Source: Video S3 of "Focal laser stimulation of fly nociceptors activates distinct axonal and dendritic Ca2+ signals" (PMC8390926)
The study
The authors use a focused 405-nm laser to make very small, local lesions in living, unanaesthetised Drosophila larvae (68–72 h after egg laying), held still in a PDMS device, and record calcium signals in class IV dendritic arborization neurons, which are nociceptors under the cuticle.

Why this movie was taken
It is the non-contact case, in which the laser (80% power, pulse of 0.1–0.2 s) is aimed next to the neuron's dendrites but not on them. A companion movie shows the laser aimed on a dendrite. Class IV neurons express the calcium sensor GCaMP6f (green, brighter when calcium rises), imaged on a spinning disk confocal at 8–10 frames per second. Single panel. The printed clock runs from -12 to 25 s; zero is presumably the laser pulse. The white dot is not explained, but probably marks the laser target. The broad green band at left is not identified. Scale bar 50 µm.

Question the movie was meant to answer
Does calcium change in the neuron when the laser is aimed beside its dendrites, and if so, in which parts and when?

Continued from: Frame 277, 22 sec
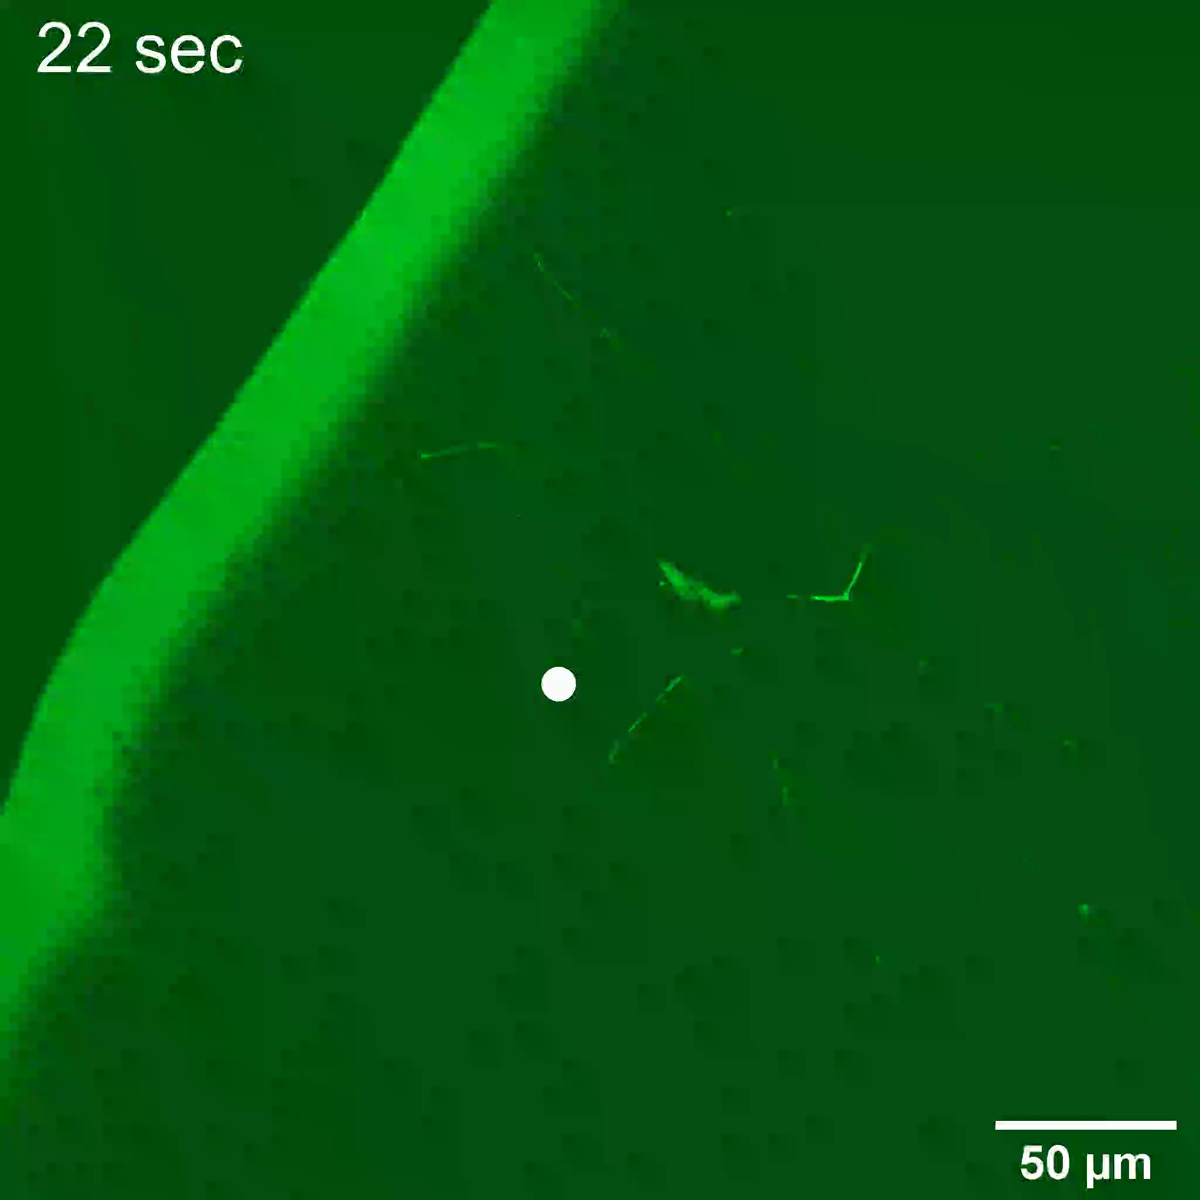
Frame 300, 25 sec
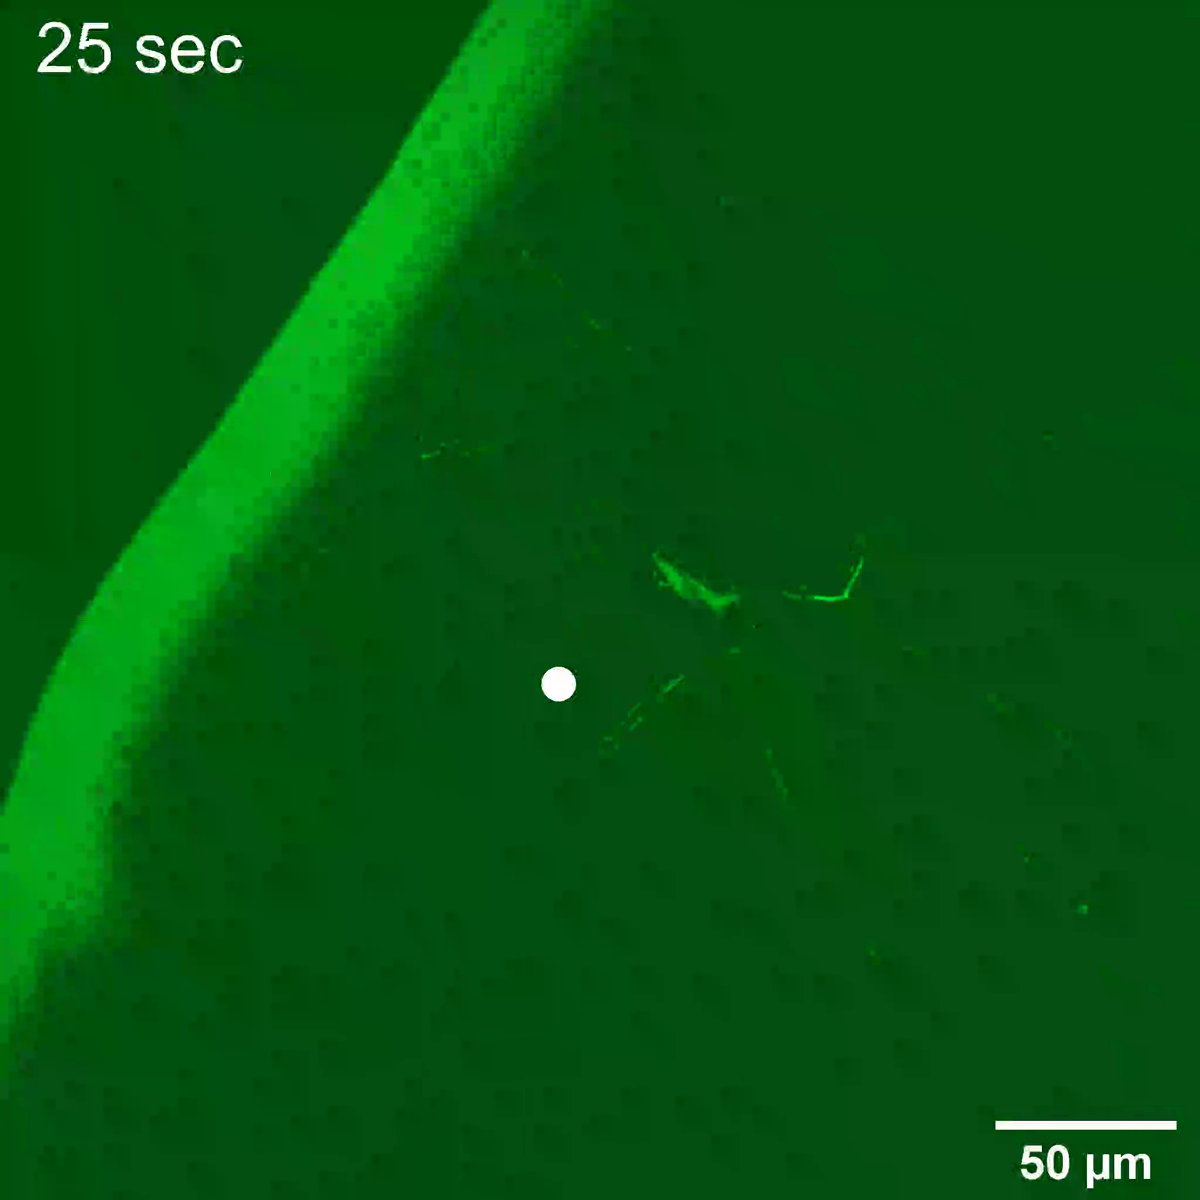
The nociceptor ends the recording, 25 seconds after the pulse, at rest: the soma and visible dendrites show no clear calcium response, and the probable axon is again barely visible. GCaMP6f stays near its earlier level in the soma and the thick forked dendrite. The soma's edge looks sharper in the last frame, but much of the image is redrawn there, so I would not call this calcium entry.

The soma and several branches shift together by roughly 1–2 µm toward the bright band in the last frame. This probably reflects slight body-wall movement or drift, and it is too small and late to read as an escape response. The dendrite nearest the dot now looks broken and partly doubled, most likely because compression mixes its old and new positions; real beading or splitting would be unlikely to appear this abruptly.

The simplest explanation is that the off-target pulse spared the major dendrites and failed to trigger strong dendritic calcium entry, yet excited the cell enough for a transient calcium rise in its axon, which has long since recovered. Brief local signals in the fine dendrites remain unresolved.

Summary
Class IV neurons detect harmful stimuli through dendrites spread along the inner surface of the larval epidermis. In other work, noxious touch, heat or short-wavelength light opens their cation channels, and strong depolarisation then admits calcium, which GCaMP6f reports. From -11 s this neuron showed a steady soma, several radiating dendrites and one long unbranched process, probably the axon, with no clear calcium rise before the pulse. At 0 s a field-wide flash lasting one frame, almost certainly laser light and the fluorescence it excites, hid the cell. From about 0.5 s the probable axon brightened, reaching three to four times its clearest resting level by 1 s. It stayed bright to about 2.4 s, dipped by 4 s, was partly raised again at 5–7 s and was back at rest by about 8 s. The soma and dendrites, including the one about 25 µm from the probable target, never exceeded their resting levels and showed no convincing severing, retraction or beading. The pulse therefore probably spared the major dendrites and was too weak to drive large dendritic calcium entry, yet made the cell fire. A small shift toward the bright band at the end probably reflects body-wall movement or drift.

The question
Yes, calcium probably changes, but only in the axon. The rise is first visible about 0.5 s after the pulse, peaks between 1 and 2.4 s and ends by about 8 s. It is not recovery from the degraded frames after the flash, because dendrites recovering at the same time return only to resting levels. The soma and visible dendrites show no comparable rise through 25 s. The companion movie, apparently of the same cell, shows that this absence is meaningful: with the laser on a dendrite, the axon brightens first and the whole arbor follows within about half a second. Compression makes faint branches come and go, so small or brief signals in fine dendrites could be missed, the exact onset and decay are uncertain, and the partial rise at 5–7 s may not be a separate event. The axon is identified by its straight, unbranched course and its early response in the companion movie, not by a marker. This agrees with the axon-only response the paper reports for non-contact stimulation.

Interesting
First, the axon responds while the dendrites do not, although the stimulus must presumably be sensed by the dendrites or soma. Spikes may admit calcium in the axon, while dendritic L-type channels need stronger depolarisation, as proposed for light versus heat in these cells (PMC4786431). I am fairly confident of the separation and less so of the mechanism. Recording spikes with axonal and dendritic calcium at graded doses, with and without Ca-α1D knockdown, would test it.

Second, what excited the cell is open: stray violet light, mild heat, or reactive oxygen and other signals from injured epidermis. A fine dendrite lies only about 6 µm from the target, so all could act within half a second. Repeating the pulse in Gr28b and TrpA1 mutants, and with catalase in the epidermis, would separate them.

Third, a compact spot about 140 µm from the soma keeps its place and, in the companion movie, its brightness while the dendrites light up. It is therefore more likely an autofluorescent granule than part of this neuron's arbor. Imaging larvae lacking GCaMP would confirm this.

